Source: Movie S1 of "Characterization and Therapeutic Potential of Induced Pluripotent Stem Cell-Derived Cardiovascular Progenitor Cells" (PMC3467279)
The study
The authors look for cell surface markers to isolate cardiovascular progenitor cells from mouse embryonic hearts and from differentiating mouse induced pluripotent stem cells (iPSCs), and test how sorted cells grow and differentiate in culture and after transplantation.

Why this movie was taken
It belongs to the single-cell cloning test. Flt1+/Flt4+ cells from GFP-expressing C57/BL6 mouse iPSCs were sorted one per well and grown feeder-free on fibronectin for about four weeks with IQ-1 (a β-catenin/p300 inhibitor) and Thiazovivin (a ROCK inhibitor). Colonies were then dissociated, replated on fibronectin and kept in differentiation medium for up to 14 days. The movie is a single panel of live cells that appears to be transmitted light, with no fluorescence colour visible; exact day, medium, magnification, frame interval and scale are not given for this file, and no clock or scale bar is seen in the supplied frames.

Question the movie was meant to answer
How do the cells behave after clonal expansion and differentiation culture; is there any movement, and if so where and with what pattern over time?

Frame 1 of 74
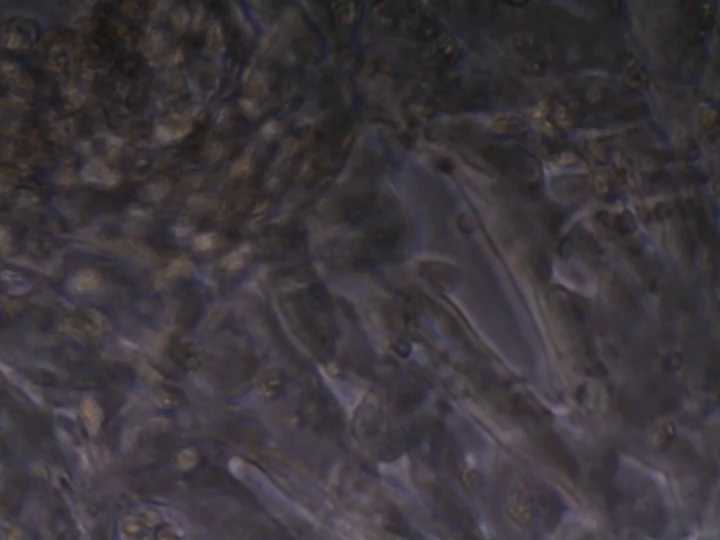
The culture descends from single Flt1+/Flt4+ progenitors, expanded as clones and then allowed to differentiate on fibronectin. Progenitors of this kind are known from other work to produce cardiomyocytes, smooth muscle and endothelial cells, so a mixed population is expected here. Immature cardiomyocytes typically beat on their own: the membrane depolarises spontaneously, calcium enters and triggers further release from internal stores, and sarcomeres shorten, then relax as calcium is pumped away. Gap junctions can spread the excitation so that neighbours contract together, while non-contractile cells are merely pulled through adhesions and matrix. The movie tests whether any descendants have gained this function, and whether movement is rhythmic, local or shared.

At this moment the cells have built a confluent, uneven layer. They pile into a dense, granular, probably multilayered mound, and beside it they spread into flat sheets and long spindle-shaped cells, many roughly aligned, around a smooth, elongated clear area that may be a gap or a very thin cell. Small round refractile bodies are probably dead cells, debris or vesicles. Transmitted light shows shape but not lineage; no striations are resolved, and a single frame cannot tell a relaxed cardiomyocyte from a contracted or non-contractile cell. This is the reference against which shortening can be judged.

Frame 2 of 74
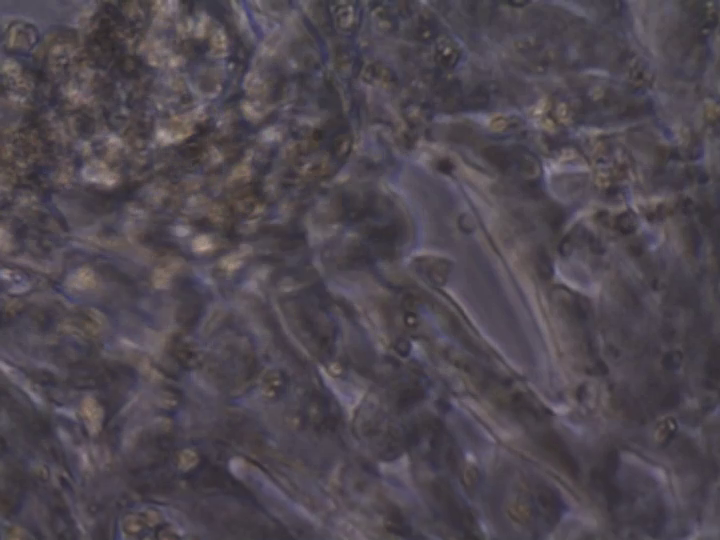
Cells around the mound draw together in this interval, the first sign that some descendants generate force. The wedge-shaped cell withdraws from the clear area toward the mound, the adjoining broad cell shifts the same way and its upper end comes down, and the mound's granules stream toward its lower margin. The far border of the clear area hardly moves, so this is local deformation and not stage drift. The overall brightening is an exposure change and says nothing about the cells.

Motion that converges on the lower part of the mound suggests active shortening there, probably actomyosin, with adhesions hauling the wedge and broad cell along. The sheet beyond the clear area also moves, but outward, away from the mound, so the mound is not simply pulling on it; other contractile cells farther out may be. Whether this is a twitch or a slower contraction depends on whether the cells return, and frame 1 need not have been a resting state.

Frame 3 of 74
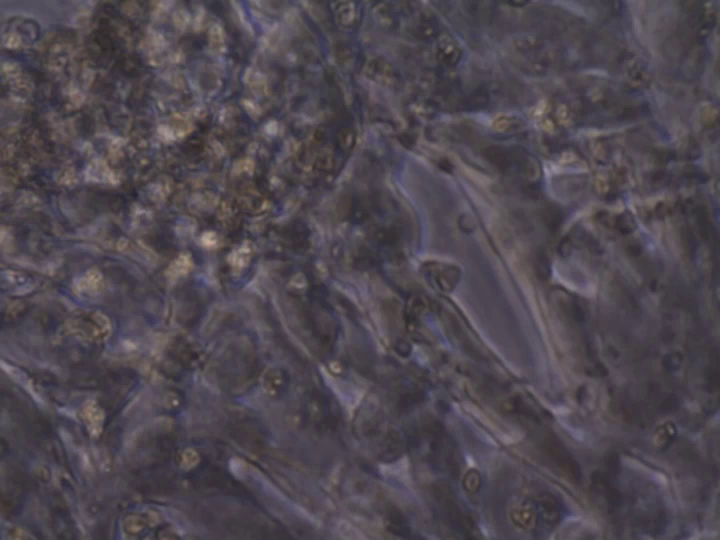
The cells that drew together now spring back, so force in this patch is released within one frame step. The refractile bodies on the mound's lower margin shift together toward the clear area and slightly up, the wedge-shaped cell slides out into the clear area, and the border of the broad cell bulges with it. All of these reverse the inward pull of the last interval.

The simplest reading is relaxation: the shortened cells stop pulling, and stretched adhesions and neighbours restore their length. The far border of the clear area still barely moves, but the sheet beyond it comes back toward the mound, ending its outward excursion, with a little of that return still to go. Both sides therefore pulled away from the clear area and have let go at nearly the same time. A pull and release this brief would suit a cardiomyocyte twitch if frames are closely spaced, but the interval is unknown and one cycle does not make a rhythm. The sharper texture is partly compression.

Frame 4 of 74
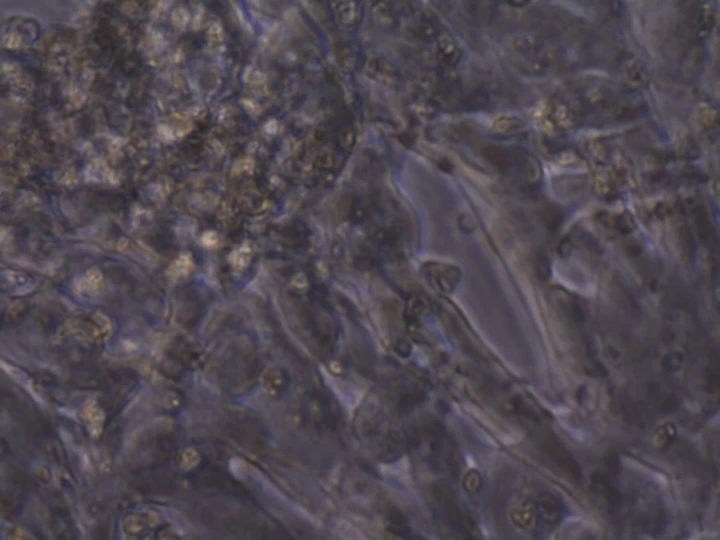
The patch completes its release and comes to rest. The refractile bodies on the mound's lower margin, the wedge-shaped cell and the near border of the clear area settle by only a trace in the direction they were already travelling, and the sheet beyond the clear area makes the last part of its return.

A quick release that ends in a hold means that the elastic pull of stretched adhesions and neighbours is now balanced, with little active force left. If these are cardiomyocytes, calcium has probably been pumped back into stores and out of the cells and cross-bridges have detached. The hold argues against steady crawling or continuous drift. A beat is still unproven: the patch would have to draw in again from this position and return to it.

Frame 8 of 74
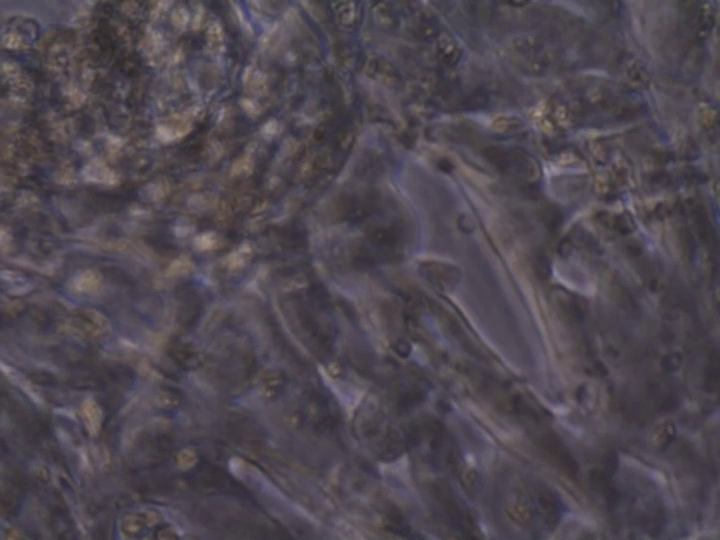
The cells stay still for most of this interval, then abruptly begin to draw in together within a single frame step. The granules of the mound smear, its lower margin moves away from the clear area, and the broad cell and wedge-shaped cell shift toward the mound with it. Cells beside the mound and the spindle-shaped cells below the wedge start to move in the same frame. The far border and the sheet beyond it have not moved and remain sharp, so neither stage drift nor whole-field defocus explains this, though compression adds to the smear.

The direction is inward, as in frame 2 and opposite to the release in frame 3, so this is the start of a second contraction. A quiet hold followed by sudden shared motion fits an excitable, twitch-like event better than crawling: probably calcium-triggered sarcomere shortening, coordinated by gap junctions or passed mechanically to passive cells. The wedge moves about as much as the broad cell, so it is already being pulled. The still sheet across the clear area may start later or may not take part this time.

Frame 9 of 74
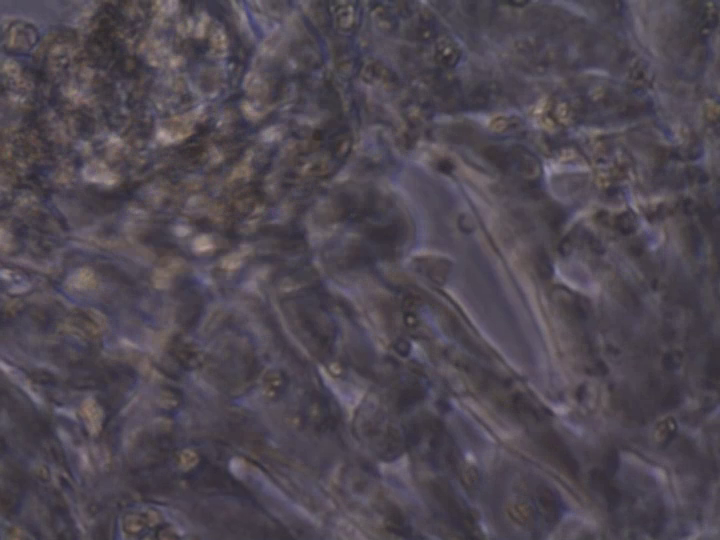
The patch reaches full shortening one frame after it began to draw in. The wedge-shaped cell retracts from the clear area, the broad cell is carried toward the mound and becomes more compact as its upper end comes down, and the refractile bodies on the mound's lower margin travel farthest, away from the clear area. The mound's granules stream down to meet them, so shortening is probably concentrated in the mound's lower part and in the cells on its side away from the clear area. The far border stays fixed and the clear area widens because its near side is pulled.

This repeats the inward pull of frame 2 from the same resting position. A fast, local, reversible movement strengthens the case for a calcium-driven cardiomyocyte beat, although smooth muscle-like contraction is not excluded.

The sheet beyond the clear area, still in the last frame, now moves too, outward and so away from the mound. The patch cannot be dragging it that way; contractile cells farther out, probably excited a little later, are the likelier cause, with elastic rebound as an alternative.

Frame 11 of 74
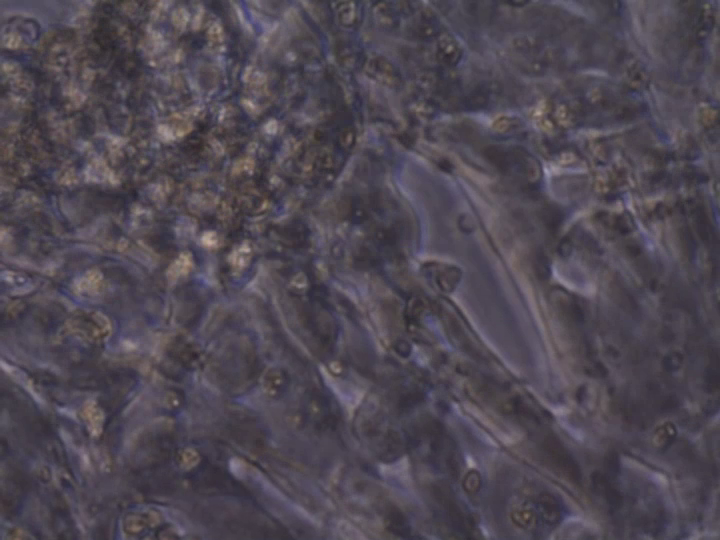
The contractile patch relaxes and springs back within one frame step, then rests. The wedge-shaped cell slides back into the clear area, the broad cell loses its compact outline and spreads flat again, and the refractile bodies at the mound's lower margin shift toward the clear area and slightly up. By frame 11 only a trace of movement remains, while the far border has stayed fixed throughout.

Pull, release and pause have now been seen twice from the same resting length, which is strong evidence for beating. Releases seven frames apart hint at a period but do not establish rhythm. Underneath, calcium is probably being pumped back into stores and out of the cells, cross-bridges detach, and stretched adhesions and neighbours restore length. The sheet beyond the clear area also returns, but in frame 10 it still has more of its way to go than the patch. It was late to start and is late to settle, as expected if a separate group of cells follows the patch. The broad cell's compaction may mean it shortens itself, or that it is simply dragged and squeezed.

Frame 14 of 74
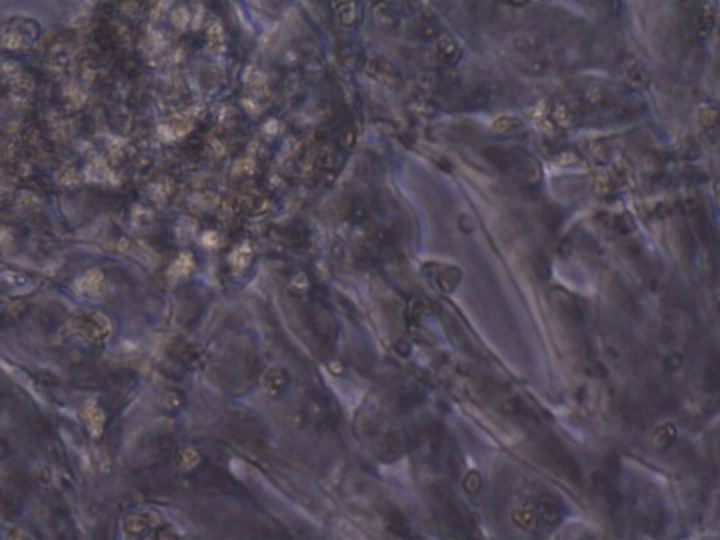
The contractile patch stays at rest. The wedge-shaped cell, the flattened broad cell and the refractile bodies at the mound's lower margin hold the positions they reached on release, and any shimmer within the mound is no larger than image flicker. The cells neither creep onward nor slip back, so the release was complete and this is a stable relaxed length, not a slow phase of crawling.

The pause has now lasted about as long as the quiet hold between the release in frame 3 and the sudden motion in frame 8. If these are cardiomyocytes, calcium is probably low, cross-bridges are detached, and the membrane is drifting back toward threshold; in other immature cardiomyocytes, pacemaker currents and calcium cycling drive that drift. None of this is visible in transmitted light. A regular pacemaker should fire again within the next frame or two; a much longer rest would point to irregular beating.

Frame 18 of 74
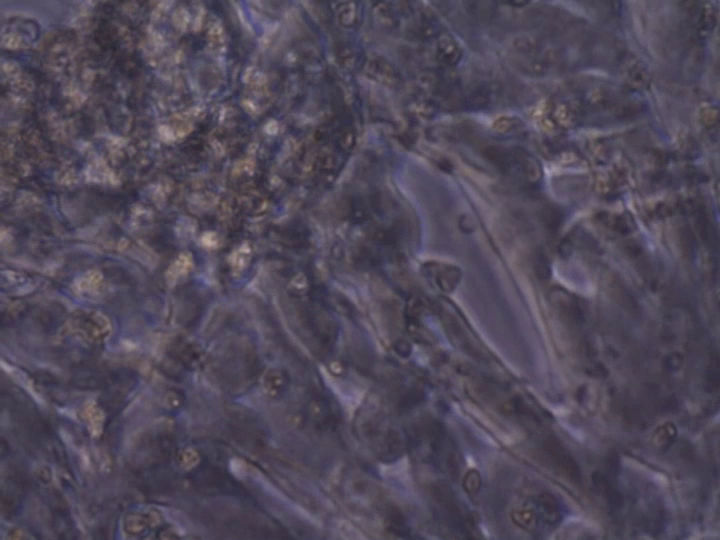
The same patch fires again and fully relaxes, so these cells repeatedly contract and return to one resting length. Within a single frame step the mound's lower margin pulls away from the clear area, the wedge-shaped cell retracts and the broad cell becomes compact. They stay drawn in for two frames, then spring back, regaining their resting outlines. The far border does not follow.

The regular-pacemaker prediction holds: onsets lie eight frames apart, and releases seven then eight. Beating with near-regular rhythm is now the best reading, though the true rate is unknown and sparse sampling could hide extra beats. Calcium release and reuptake in immature cardiomyocytes probably drive the cycle, with a spontaneously firing cell triggering its neighbours.

The sheet across the clear area joins the beat late. In the first shortened frame the patch is well drawn in but that sheet has scarcely moved; in the second it swings outward, away from the mound, and then returns. The order repeats the previous beat and suggests two contracting regions fired in sequence, although compression may exaggerate the delay. The broad cell mostly travels with the mound, so its compaction does not show that it shortens actively.

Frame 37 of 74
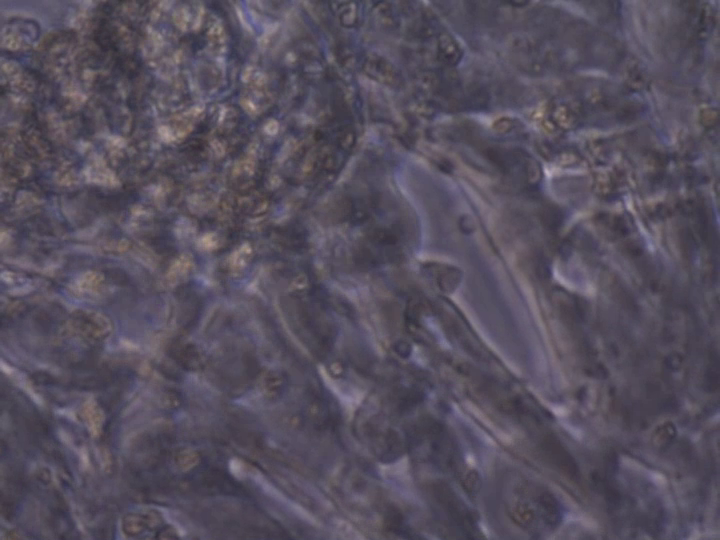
The contractile patch keeps beating at an almost unchanged pace, so its pacemaker and the cells' force machinery hold steady through two further beats and the start of a third. In the latest complete beat the cells begin to shorten, draw in fully one frame later and regain their resting outlines by the next; they then rest for about four frames before a new onset, seven frames after the last. The earlier seven- and eight-frame gaps therefore fit a single period of slightly over seven. Between beats the mound, broad cell and wedge return to the outlines seen in frame 18, so there is no net crawling or remodelling. Complete relaxation each time implies that calcium is cleared efficiently before the next firing.

The current frame catches the very start of a beat. The lower margin, broad cell, wedge and the spindle-shaped cells below them have all moved inward by a small, similar amount, so no first mover can be picked out within the patch. The sheet across the clear area remains essentially at rest. In both completed beats it again swung outward after the patch had begun to draw in, so its lag is reproducible and the mound side probably leads.

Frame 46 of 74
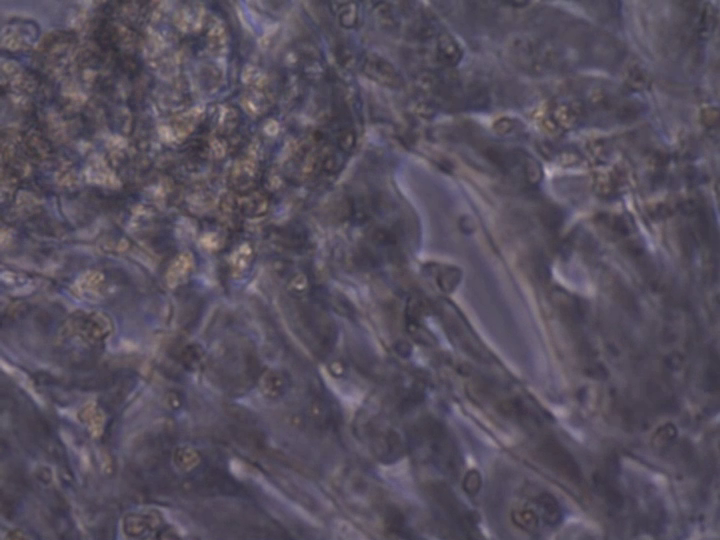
The contractile patch completes two more shortenings and returns each time to the same resting state, so force production and relaxation show no sign of tiring. The beat that was just starting in frame 37 is full in the next frame and released in the one after. After a quiet hold of several frames the mound's granules streak obliquely again, the broad cell becomes compact and the wedge-shaped cell withdraws from the clear area; they stay drawn in for two frames and regain their resting outlines in the current one. The far border stays fixed, and the clear area returns to its earlier shape.

The brief contraction and longer rest still fit cardiomyocytes cycling calcium with a stable pacemaker, the surrounding adhesions and neighbours restoring length each time. Releases again appear seven frames apart, although beats falling between frames could be missed. Neither lasting shortening nor growing slack develops, which argues against tonic smooth muscle-like contraction.

In the latest beat the patch is strongly drawn in one frame before the sheet across the clear area makes most of its outward swing. Two regions thus share one rhythm but not one exact moment.

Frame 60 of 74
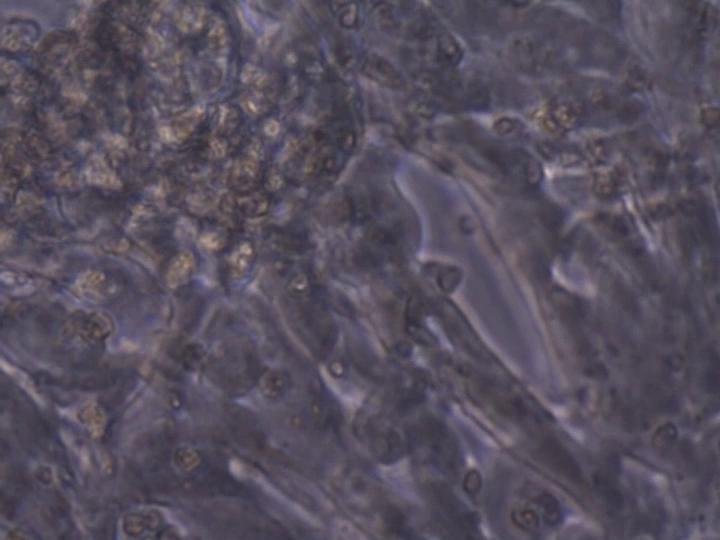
The patch skips a beat and then resumes, the first clear break in its rhythm. After the release in frame 46 the cells rest for about twelve frames, through the moment near frame 51 when the next beat was due. Then they draw in within one frame step, stay shortened for two frames and relax in the current one. The gap is almost exactly two of the usual periods. A pacemaker that kept firing while the patch failed to respond would give this timing, but a single pause in the pacemaker could match it by chance. Cultured mouse heart-cell layers are known to beat irregularly, with occasional long pauses [PMC9541716].

The sheet across the clear area pauses as well and resumes with the same beat, again swinging outward mainly one frame after the patch has drawn in. A shared silence means the two regions are linked: they probably depend on one trigger, or the far one needs the near one to excite or stretch it.

The mound, broad cell and wedge return to their frame 46 outlines, and the first contraction after the pause is of similar size, so force and relaxation have not visibly changed.

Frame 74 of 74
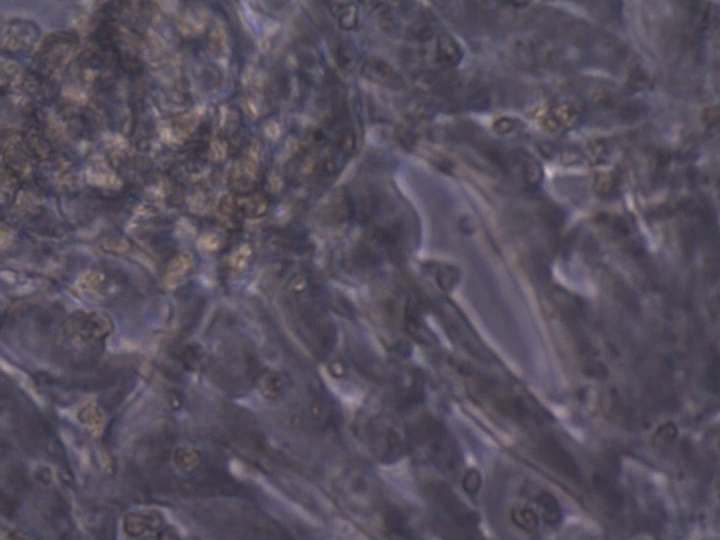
The patch ends the movie as it began, beating around one stable resting length, so some descendants of the sorted progenitors have gained repeatable contractile function. Two beats follow the pause at the usual seven-frame spacing, so whatever interrupted the rhythm left no lasting slowing. In the second, the cells hold still for about five frames, show a trace of inward movement, then draw in fully one frame later: the mound's lower margin pulls away from the clear area, the broad cell is compacted and the wedge-shaped cell withdraws. In the current frame they are nearly back, with a small remainder of relaxation to go.

This last shortening is the deepest sampled in the movie. A brief twitch caught nearer its peak explains that without any gain in force, but it does argue against fatigue.

The sheet across the clear area again moves outward with each beat, and in the current frame it has more of its return left than the patch. Beating therefore extends beyond the mound, probably through two contractile regions that follow one rhythm with a short delay. Calcium-driven cardiomyocyte contraction remains the best reading, but without striations, markers or calcium imaging the lineage is inferred.

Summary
Descendants of single sorted progenitors form a mound and neighbouring sheet that contract and relax repeatedly. The movie opens during a contraction that is full in frame 2. Released positions appear at frames 3, 10, 18, 25, 32, 39, 46, 60, 67 and 74. Intervals are seven or eight frames, with a mean period of about 7.1, except for one gap of two periods. Each contraction occupies about one or two sampled frames. The mound's granules stream toward its lower margin, that margin pulls away from the clear area, and the broad cell, wedge-shaped cell and spindle-shaped cells below are drawn toward it; all then return to nearly the same resting length. The sheet beyond the clear area also moves in every beat, outward and slightly later, while the far border between the two regions stays almost fixed. The likely engine is spontaneous depolarisation, calcium-triggered sarcomere shortening and calcium removal, coordinated by gap junctions or mechanical pull; none of these is imaged. Beat strength shows no decline.

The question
The movie clearly shows movement, and it is repetitive and nearly rhythmic. Motion is strongest at the mound's lower margin, the broad cell and the wedge, and weaker but repeatable in the sheet across the clear area, which moves in the opposite direction. Frames 1–3 and 8–11 show pull, release and rest; frames 16–18 repeat the cycle; frames 44–46 and 73–74 show it persisting. Ten beats are seen, with one expected beat absent near frame 51. The movie answers only partly what the cells have become: beating strongly suggests cardiomyocytes, but no marker, striation or calcium signal confirms it. Without a frame interval, the rate per minute is unknown, and one clip cannot establish clonality or how often clones beat.

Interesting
First, one beat is missing between onsets at frames 44 and 58, and the next arrives two periods later. A pacemaker may have kept firing while the patch failed to respond, or the pacemaker itself may have paused; cultured mouse heart-cell layers do show occasional long pauses [PMC9541716]. Confidence that motion is absent across the whole field is high; that it is physiological is moderate, because the frames in the pause are not exact copies but an edited recording cannot be excluded. Fast calcium or voltage imaging with timestamps would test this.

Second, the sheet across the clear area swings away from the mound in all ten beats, and both its outward swing and its return come later than the patch's, by roughly half a frame on average. High confidence that it moves, moderate that it lags, since compression blurs fast frames. The patch cannot be pulling it outward, so a second contractile group farther out, fired in sequence, is the likeliest cause; elastic rebound is an alternative. Because both regions fall silent in the same pause, they probably share a trigger, through gap junctions or by stretch. Wider-field calcium imaging, a gap junction blocker, a myosin inhibitor such as blebbistatin and staining for cardiac troponin T and connexin 43 would separate these.

Third, the broad cell becomes compact with each beat, but it mostly travels with the mound and hardly darkens, so passive dragging explains it at least as well as active shortening (low confidence in its own contraction). Calcium imaging, traction-force microscopy or laser-cutting its link to the mound would distinguish the two.

